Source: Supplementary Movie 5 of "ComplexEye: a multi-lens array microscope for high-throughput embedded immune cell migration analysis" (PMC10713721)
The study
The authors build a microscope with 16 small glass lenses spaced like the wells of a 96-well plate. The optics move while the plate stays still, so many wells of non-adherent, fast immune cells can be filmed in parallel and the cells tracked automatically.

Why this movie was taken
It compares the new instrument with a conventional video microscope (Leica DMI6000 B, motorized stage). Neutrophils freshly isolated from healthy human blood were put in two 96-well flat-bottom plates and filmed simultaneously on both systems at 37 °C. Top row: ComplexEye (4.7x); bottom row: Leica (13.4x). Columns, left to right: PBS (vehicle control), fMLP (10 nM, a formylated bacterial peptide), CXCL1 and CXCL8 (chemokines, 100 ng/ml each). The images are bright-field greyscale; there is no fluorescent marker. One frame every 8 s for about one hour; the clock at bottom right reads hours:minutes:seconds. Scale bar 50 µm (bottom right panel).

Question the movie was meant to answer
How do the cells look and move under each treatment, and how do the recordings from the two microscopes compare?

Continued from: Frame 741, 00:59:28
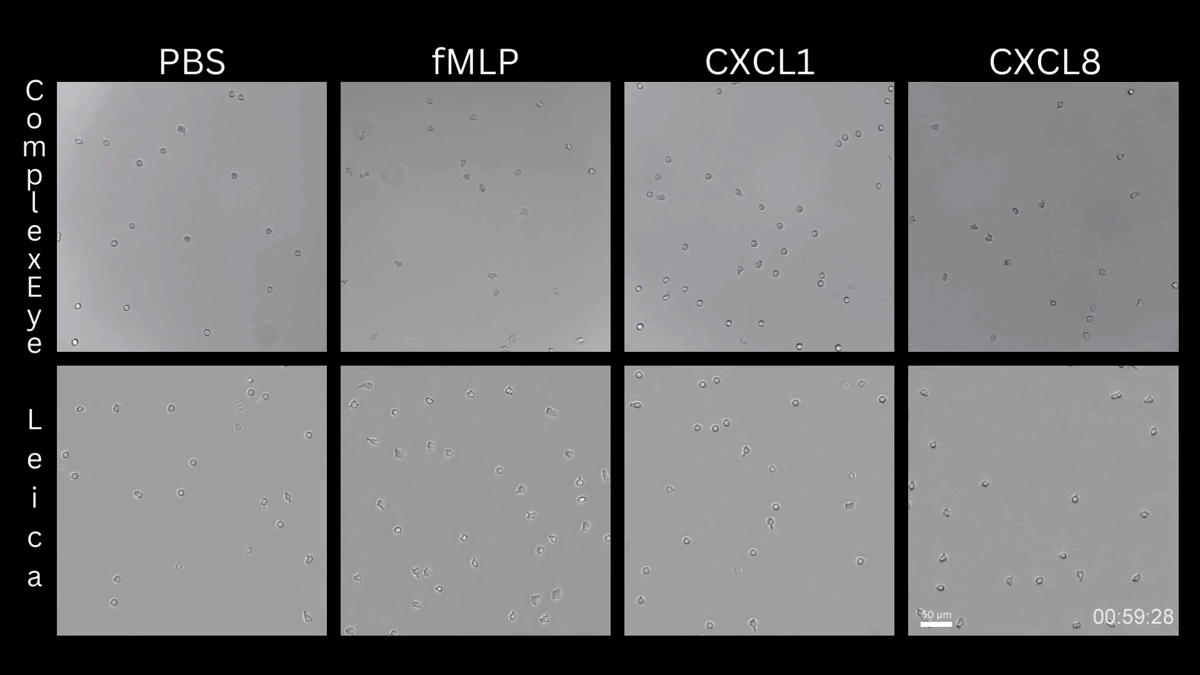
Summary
Human neutrophils crawl by pushing out a front, probably Rac-driven actin, while myosin II retracts the rear. In this system, fMLP and CXCL8 receptors bias cells toward that polarised state, but some polarise without ligand. At 00:00:00 shapes were already mixed in every treatment. Within 00:03:28 fMLP and CXCL8 cells were crawling on both systems, and they kept dispersing and regrouping for the hour. Over one-minute windows fMLP cells averaged about 12–15 µm/min and CXCL8 cells 8–10 µm/min, against 3–5 µm/min in PBS; some CXCL8 cells steered steadily for about 100 µm (00:39–00:47). CXCL1 cells moved no more than PBS cells: most stayed round and in place, with a few crawlers. ComplexEye PBS cells became mostly round by 00:09:36, probably as isolation priming faded. Leica PBS held more crawlers, reaching about 16 µm/min and restarting after pauses. Contacts were usually transient, and no shared heading appeared among the crawlers, which fits chemokinesis. Every well contains repeated images, most often Leica CXCL8, so short-interval speeds are uncertain.

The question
Both systems give the same answer in these wells. In about three minutes, 79% of fMLP and 76% of CXCL8 cells move more than 15 µm on ComplexEye, against 10% in PBS and 8% in CXCL1; on Leica the shares are 83%, 66%, 29% and 25%. So fMLP and CXCL8 drive migration, and CXCL1 at this dose cannot be told from vehicle; compare 00:09:36, 00:26:24 and 00:58. Round cells have the same displayed size in both rows, and both resolve shape and displacement, with protrusions clearer on Leica. The Leica images appear to have their time-average subtracted, which fades immobile cells to faint rings and makes PBS and CXCL1 look livelier than they are, though Leica also has more true PBS movers per field. Separate plates and one field per condition prevent a firm ranking without replicates.

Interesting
1. Under the same ligand, crawlers pass round neighbours, notably in Leica CXCL1 (00:11–00:19). The round cells are of two kinds: some stay within a few micrometres for many minutes, while others drift together by about 7 µm (00:34–00:36) and 20–30 µm (after 00:47), as if carried by the medium. I am confident of the behaviour; differences in adhesion or priming are a guess. Track cells, then stain each for CXCR2, CD62L and CD11b, and test attachment with gentle flow.

2. CXCL8 mobilises most cells on both systems while CXCL1 mobilises few. On human neutrophils CXCR1 appears to recycle faster than CXCR2 [PMC6321254], so it may sustain the response, although in zebrafish it is Cxcr2 that persists [PMC6856356]; potency at equal mass dose is an alternative. High confidence in the difference here, low in the mechanism. Run dose curves with CXCR2-selective and dual CXCR1/2 blockers.

3. Some resident cells stir, shift by 5–20 µm and return to the same spot, in Leica PBS (00:27–00:38) and in ComplexEye CXCL8 (00:54–00:58). They may be tethered by an unreleased adhesion. Moderate confidence in the return, low in the cause. Film them unsubtracted, with a membrane label and interference reflection, and block β2 integrins.

